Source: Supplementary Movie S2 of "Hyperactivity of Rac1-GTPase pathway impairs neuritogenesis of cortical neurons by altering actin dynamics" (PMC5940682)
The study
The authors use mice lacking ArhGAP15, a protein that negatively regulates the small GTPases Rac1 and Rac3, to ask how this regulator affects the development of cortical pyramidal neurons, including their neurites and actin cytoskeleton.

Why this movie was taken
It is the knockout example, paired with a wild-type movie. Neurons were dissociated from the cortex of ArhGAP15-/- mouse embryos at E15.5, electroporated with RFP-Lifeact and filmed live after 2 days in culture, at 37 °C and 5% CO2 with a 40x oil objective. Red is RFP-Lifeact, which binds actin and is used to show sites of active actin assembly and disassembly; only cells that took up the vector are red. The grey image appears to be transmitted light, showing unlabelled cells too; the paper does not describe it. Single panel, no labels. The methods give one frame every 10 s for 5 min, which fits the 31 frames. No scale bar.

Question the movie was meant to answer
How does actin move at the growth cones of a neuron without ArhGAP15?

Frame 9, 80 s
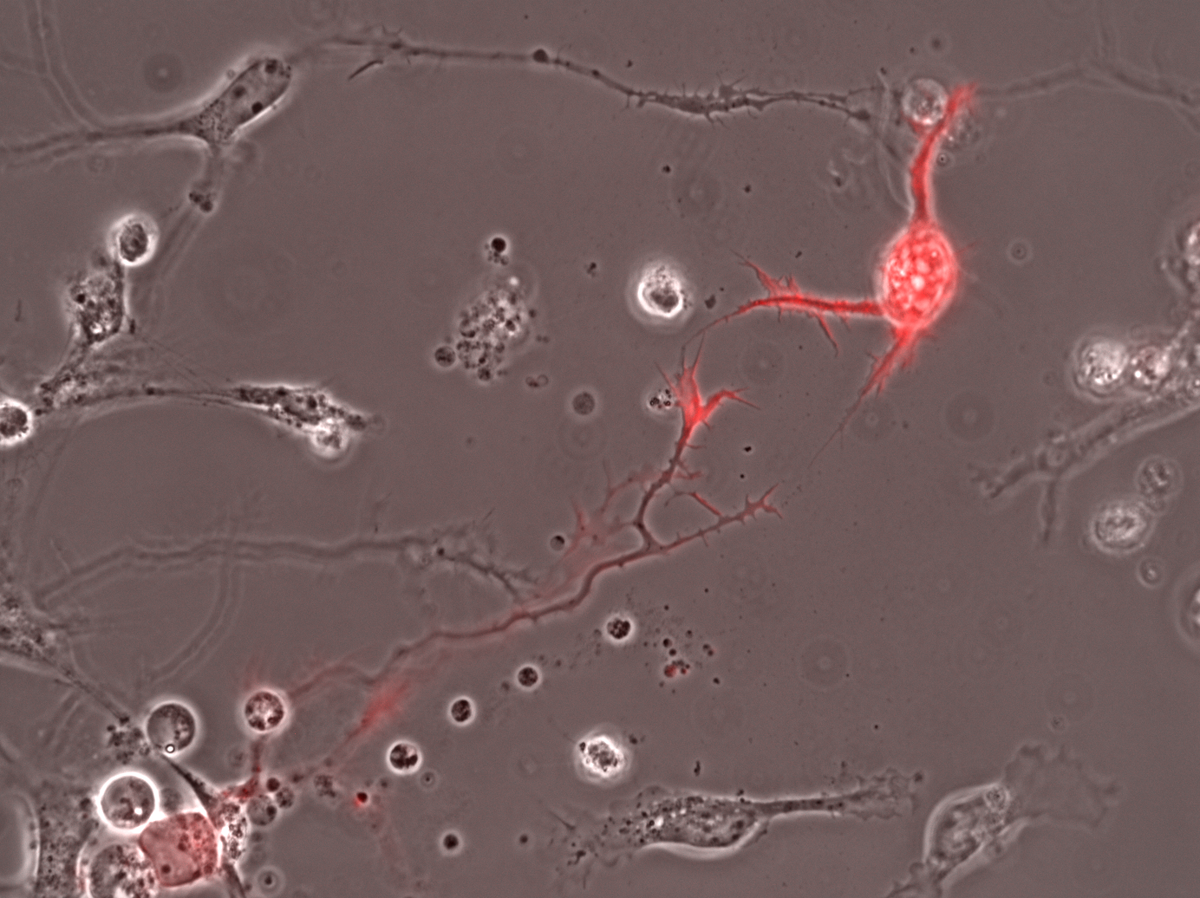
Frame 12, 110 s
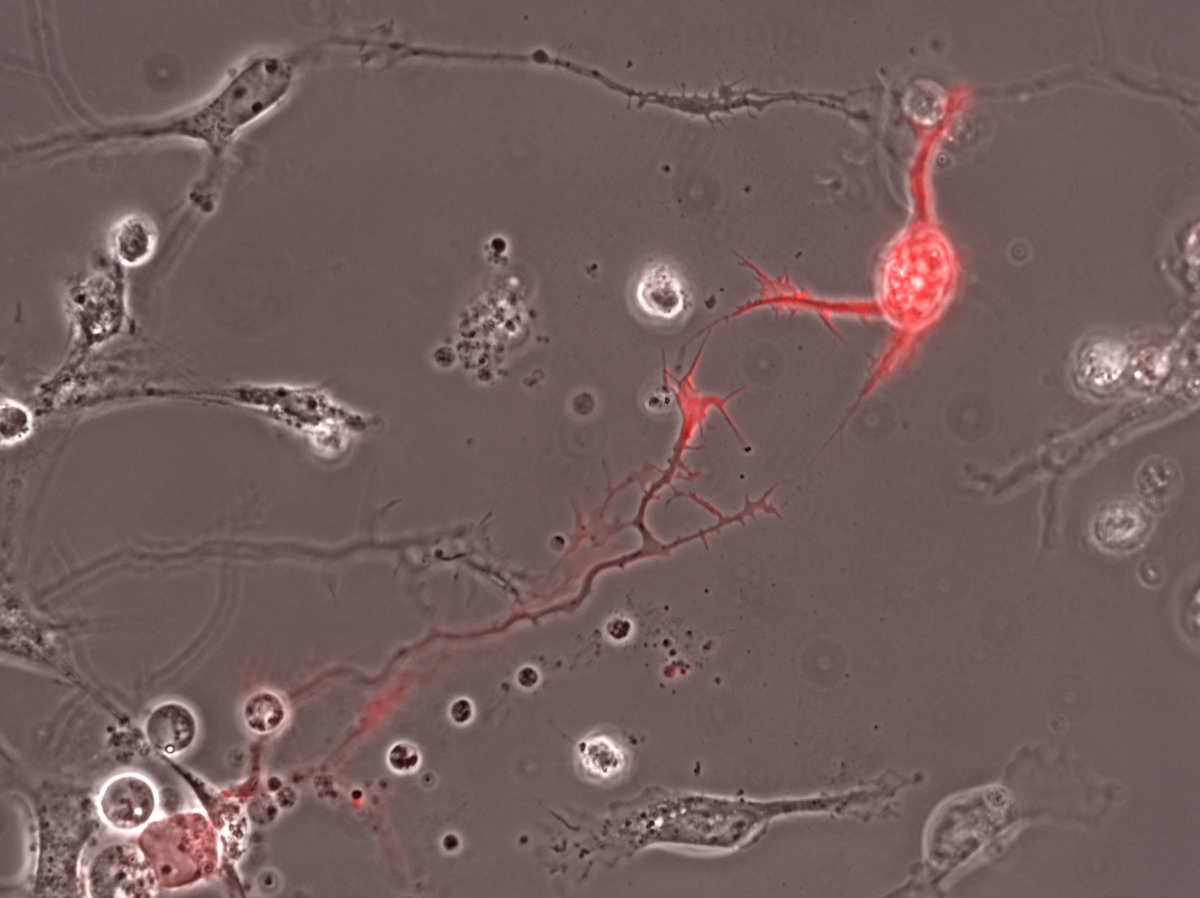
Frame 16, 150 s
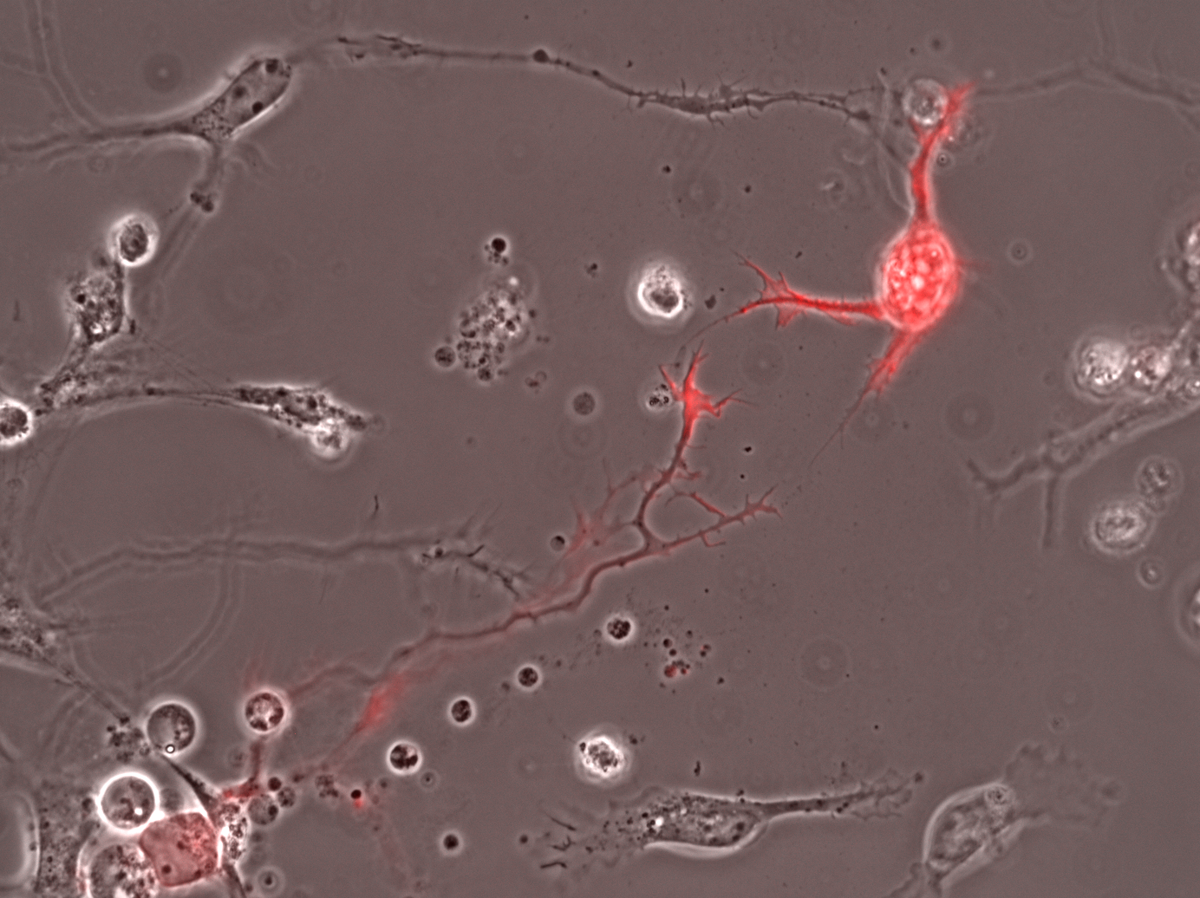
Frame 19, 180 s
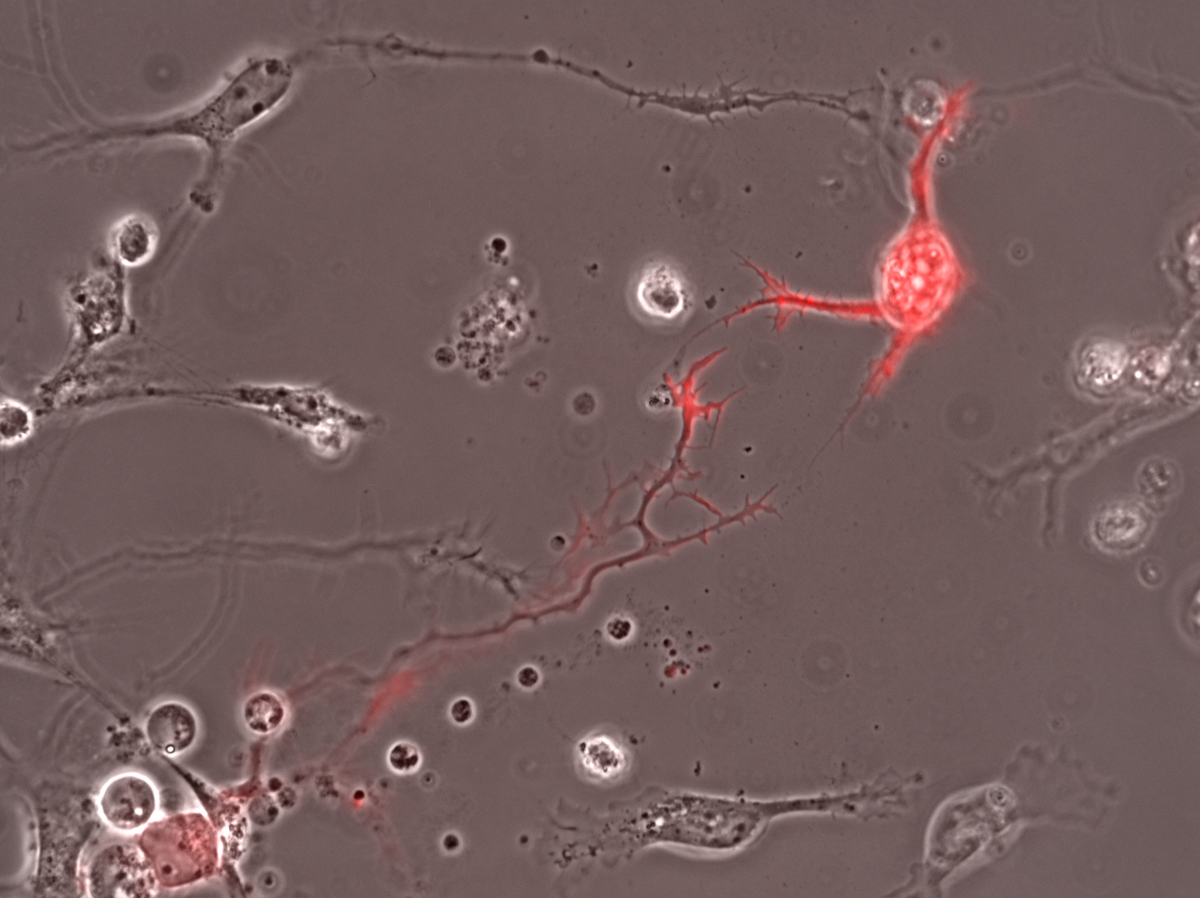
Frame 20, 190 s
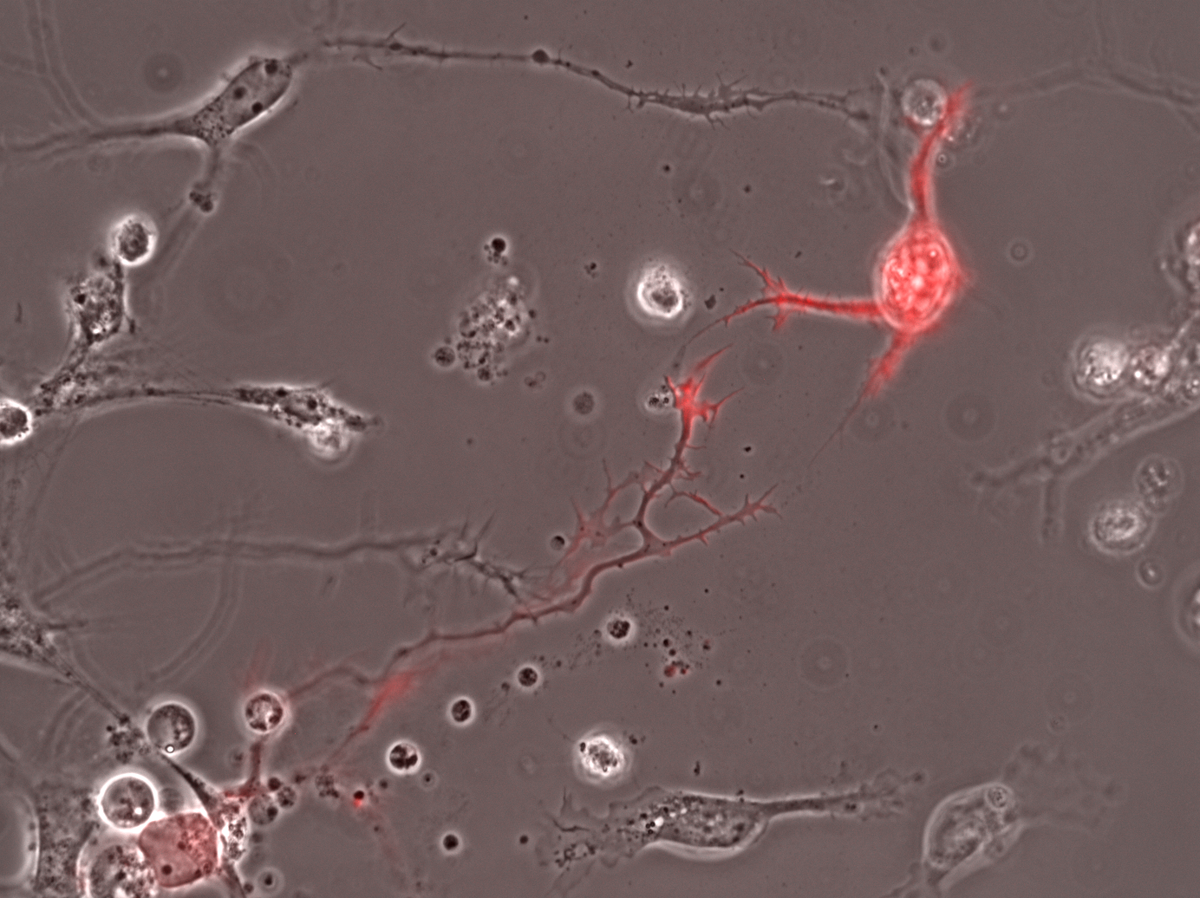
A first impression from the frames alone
One filopodium keeps its tip almost fixed while its root is drawn back, webbed over and replaced. Seen: from 80 s the tip stays nearly in place while its arm retreats, the stub disappears, a web crosses it (240-260 s) and its base moves to the web corner by 280 s. Neighbouring prongs swing, buckle or vanish. It looks slack at 140 s, when the adjacent prong buckles. Known: filopodial tips can adhere through integrin complexes, and adhesions can guide later protrusion. Inference: an adhered tip lets one bundle survive turnover of the network it springs from and be attached to a new network. Changing the root of a persisting filopodium is seldom emphasised, since filopodia are usually described as growing and retracting on a fixed base.

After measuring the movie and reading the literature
Anchored filopodium stays while its root is replaced
In one growth cone, a thin finger of membrane stays on the same line for over three minutes while the arm behind it pulls back, and it ends up apparently joined to a different part of the growth cone.

What could not be tested comes first. No adhesion marker, depth information or fast imaging exists here, so adhesion, physical joining and identity between 10 s frames are inferred. The root change rests on 1 filopodium of 1 followed in the knockout movie; wild type gave no clear case.

A growth cone explores with filopodia, thin fingers stiffened by actin bundles. The first reader reported one whose tip stayed almost still while its root was drawn back, webbed over and replaced. The event is visible in both Lifeact and transmitted light, with drift under half a pixel.

Measurement changes what is fixed. At x=740 the distal shaft keeps one line from frame 10 to 31, with lateral SD 0.3-0.4 px, as still as a static branch. The tip slides 18 px in and out along that line. The root, read by eye, goes back about 38 px, then jumps forward when the web takes over. A neighbouring prong moves 7-27 px per frame. At 140 s the shaft is kinked between its moving root and still distal part, which suggests an anchor along the shaft rather than at the tip. Against this, the root retreats mainly along the shaft's own line, and in the last three frames the shaft shifts about 1 px and dims in red. The only coating named is poly-L-lysine.

At frames 25-27 a web edge and a new prong meet the shaft. The old link weakens and is gone by frame 29 in both background-subtracted channels. Raw red signal there did not fall, because the bright trunk overlaps it. By eye, the shaft then hangs from the web corner. Close overlap is not excluded.

One wild-type filopodium also stays put while its thick parent arm withdraws and kinks, so the anchoring need not come from the knockout. How common it is was not counted.

The source paper uses the movie for total actin movement by kymograph. Fig. 5, Supplementary Fig. S3 and the text examined do not describe this event.

The nearest paper opened, PMC3705140, describes attached filopodia pulled out as retraction fibres, and filopodia merging and folding. Shaft adhesion with mobile distal ends is in PMC4167701, bundle fusion and re-embedding in PMC7296148, and kinking and breaking in PMC9068697. What is left is the sequence: anchored filopodium, old root lost, new web adopting it within about 40 s, seen once. Imaging every 1-2 s with an adhesion marker, and in depth at the crossing, would settle it.

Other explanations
1. Tip assembly balancing rearward pull, no adhesion (0.2). For: the tip lengthens and shortens; root retraction is mostly collinear. Against: kink at frame 15; sideways root shifts (range 5.8 px, by eye) did not move the distal shaft.
2. Lost and replaced by another filopodium on the same line (0.08). For: 10 s sampling; a track on the glass could guide regrowth. Against: shaft detected in all 23 frames.
3. Web and prong only overlap the shaft, old link out of focus or hidden (0.35, swap only). For: single plane; X-crossing at frames 26-27; raw red link not falling. Against: no other connection visible by eye from frame 29 to 31.
4. Drift, bleaching or display artefact (below 0.02): excluded by registration and agreement of channels.

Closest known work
Nearest: PMC3705140 (opened), NG108-15 growth cones with LifeAct. Filopodia that stay attached during collapse are pulled out as straight retraction fibres as the neurite withdraws; filopodia also merge, kink and fold; regrowth along retraction fibres is cited. Same: attached filopodium, withdrawing root, merging, kinking. Left as new: one surviving filopodium handed to a new web, 1 event, not described in the passages read.
PMC4167701 (opened): fibroblast shaft adhesions overrun by lamellipodia; non-adherent distal sections bend or move. Differs: integrin marked, no change of base described in the passages read.
PMC7296148 (opened): actin bundles cross, fuse, buckle and re-embed. Differs: bundles embedded in fibroblast lamellipodia.
PMC2910478 (opened): lamellipodium retracts towards filopodial bases while filopodia grow; anchoring and merging. Differs: melanoma cells.
PMC9068697 (opened): neuronal filopodia kink, bend and break in cofilin-rich regions; a possible route for losing the old segment.
PMC3012734 (opened): on plain substrate filopodia sweep and retract; aligned ones are stable.
PMC5651867 (opened): tip retracts then re-extends, in a new direction.

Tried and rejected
Automatic tip tracking jumped to the neighbouring prong in red at frames 8, 9 and 16; tip positions were corrected against images. The kymograph was too coarse at 10 s to resolve flow in the shaft. The first lateral script stopped on an error and was rerun. The raw red link measure, which did not fall, was confounded by the bright trunk; a background-subtracted path replaced it, chosen after seeing the first result. Knockout-only anchoring was rejected because one wild-type filopodium shows it. A fixed adhesive tip was rejected in favour of a still distal shaft.

